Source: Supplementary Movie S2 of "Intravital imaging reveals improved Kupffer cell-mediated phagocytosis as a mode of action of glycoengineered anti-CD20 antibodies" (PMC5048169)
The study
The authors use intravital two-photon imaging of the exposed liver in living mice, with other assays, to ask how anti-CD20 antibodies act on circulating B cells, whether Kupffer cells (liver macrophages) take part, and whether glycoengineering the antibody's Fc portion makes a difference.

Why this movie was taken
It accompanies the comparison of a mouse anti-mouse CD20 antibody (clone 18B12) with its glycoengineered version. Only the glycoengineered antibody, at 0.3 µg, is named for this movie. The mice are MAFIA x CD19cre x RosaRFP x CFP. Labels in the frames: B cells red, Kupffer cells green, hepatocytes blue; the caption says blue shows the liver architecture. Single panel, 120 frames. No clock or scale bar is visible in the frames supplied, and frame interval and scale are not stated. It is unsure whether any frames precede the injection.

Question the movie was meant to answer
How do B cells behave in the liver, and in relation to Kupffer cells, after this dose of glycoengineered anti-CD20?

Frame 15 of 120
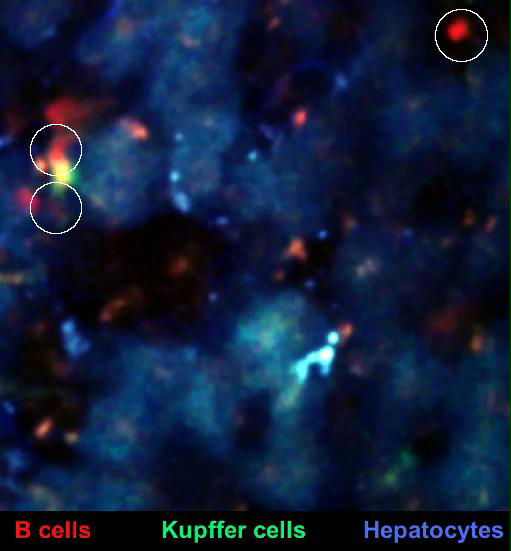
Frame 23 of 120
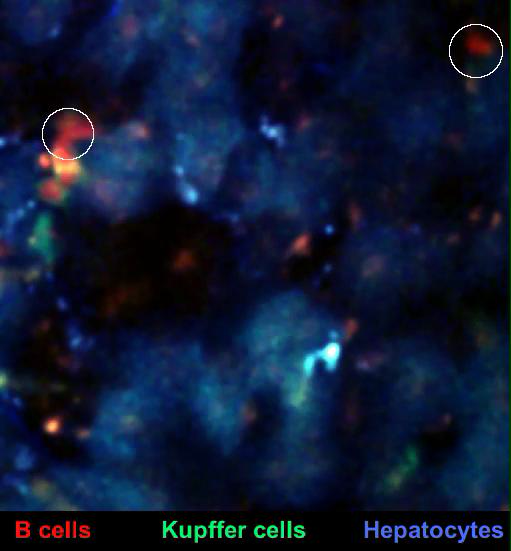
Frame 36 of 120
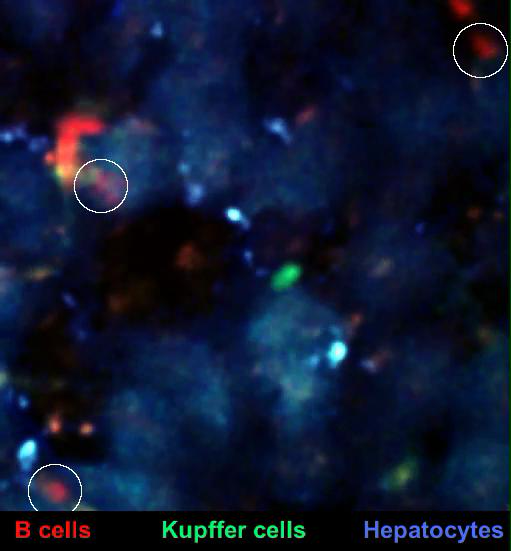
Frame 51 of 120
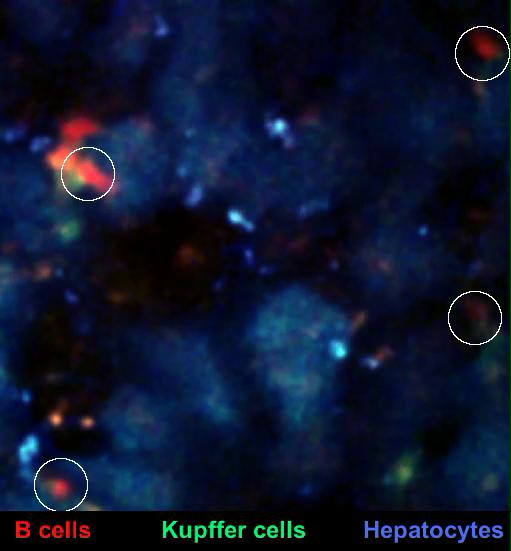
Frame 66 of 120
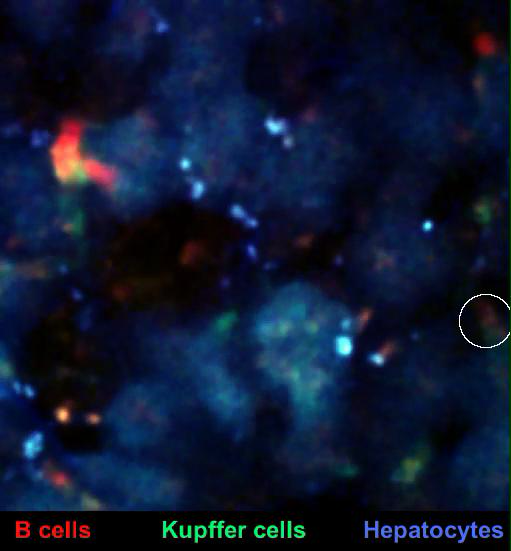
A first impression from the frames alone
The 'fixed' far-corner B cell seems to move slowly against the tissue, first one way and then back. Seen: between frames 15 and about 28 the B cell moves inward by roughly one cell width, while nearby bright granules shift little or the other way. From about frame 58 to 120 it moves toward the edge about twice as far as most landmarks (granules, the other Kupffer cell, the rod in the dark hepatocyte). My notes called this staying put with tissue drift. Known: lymphocytes can crawl along sinusoidal endothelium. Inference: this B cell may be crawling or sliding on a loose hold, unlike the cells pinned at the cluster, which would also fit its better-kept RFP. Uneven tissue stretch is the main alternative; distances are judged by eye.

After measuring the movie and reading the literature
Held B cell shifts against the tissue
In one mouse liver movie, one stopped B cell (1 of 1 cell that could be tracked reliably) really shifts by about a cell width against the tissue and later creeps most of a cell width in another direction, but the movie cannot tell whether it crawls, is carried by a macrophage, or is nudged.

Limits first: this is one B cell in one movie, with no clock, depth stack or labelled endothelium, so the cause of the motion is untested.

The cell stops at frame 15 in the far upper-right corner, in a dark sinusoid above a faint green strand, and remains to the end. The first reader suspected movement against the tissue. It is there. With red cells and author circles masked and the tissue registered locally, the cell shifts about 25 px (1.3 cell widths) toward the strand, mostly in frames 17-22, rests until about frame 60, then creeps about 17 px upward by frame 110. Tissue patches in the same registration leave a median of 2-3 px and at most 9 px, n=118. The hepatocyte edge below the cell shows no matching trend. Two weaknesses remain. Frames 18-20 hold a second red body and a brightness step, so replacement may contribute to the first leg. The late leg is only about twice the worst null value, and the strand below fades, so depth drift is not excluded.

Who moves the cell cannot be told. Carriage by a Kupffer-cell process leads at about 30%: the cell hops to the strand, the strand's green centroid later moves the same way, and 1 cell in Movie S3, inside a Kupffer sleeve, shifts about a cell width in frames 26-30. But the granule in the strand stays behind while the cell rises, and the strand's peak fades in place rather than travelling. Crawling or sliding, the first reader's idea, is about 25%: it fits the granule left behind, but the late pace is under 2% of a cell width per frame and no leading edge is seen. Depth or corner distortion takes about 25%, and passive nudging or replacement about 20%. In Movie S1, B cells appear to creep beside Kupffer cells before rituximab, so such motion need not be an antibody effect. Stable red (112 to 99) agrees with no visible engulfment but does not choose between mechanisms.

The source text, Figs 2-4 and supplement text do not report displacement of arrested cells. Motile Kupffer protrusions that capture particles and crawling of other lymphocytes are known. Two closely related antibody papers could not be opened. What is left is a small, confirmed motion of a familiar kind, in one cell.

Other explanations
(1) Self-driven crawling or slow sliding on the sinusoid wall, the first reader's reading (about 25%). For: real relative motion, bright compact unengulfed cell, strand granule left behind. Against: late pace about 0.3 px/frame, under 2% of a cell width per frame; no clear leading edge; endothelium unlabelled; no clock. (2) Depth drift or local distortion at the field corner (about 25% for the late leg). For: strand and granule fade after about frame 92-100; registration is extrapolated at the corner; null reaches 8 px. Against: hepatocyte edge has no 16 px trend; a round cell should not slide that far with focus. Not testable in a single plane. (3) Passive settling, nudging by flow and passing cells, or replacement at frames 18-20 (about 20%). For: other red cells pass at 18-20 and 34-39; brightness step. Against: explains the first leg better than the steady late creep. (4) Rigid or smooth stage drift as the whole cause: rejected.

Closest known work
Nearest opened: PMC9525399 (passages), motile Kupffer protrusions catch and take up particles; left as new is only one antibody-treated B cell shifting while held, with cause untested. PMC5048169 (source; passages): arrest and engulfment, same system, no tracking of arrested cells. PMC5585239 (passages): crawling iNKT cells grabbed and fragmented by Kupffer cells; describes B cells as captured from flow. PMC7527534 (review; passages): Kupffer protrusions scan back and forth, iNKT and T cells crawl. PMC3859399 and PMC3904600, the two closest by topic: attempted, not in the open collection, unread, and may already show this.

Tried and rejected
Stage drift and smooth stretch as sole cause: rejected. Kupffer carriage at 45% in my first draft: lowered to 30% because the strand granule stays behind and the green peak fades in place. Absolute green profile: discarded, as unmixing left a false +8 background in the dark and a hole at the cell. White granule before frame 53: unreliable because of the author circle. Comparison cells: right-edge too dim, bottom-left faded and its track is unreliable, cluster-arm swapped object, so none gives a clean second B cell. Two scripts crashed part way; only lines printed before the crash are used. Call budget is exhausted, so no further test could be run.

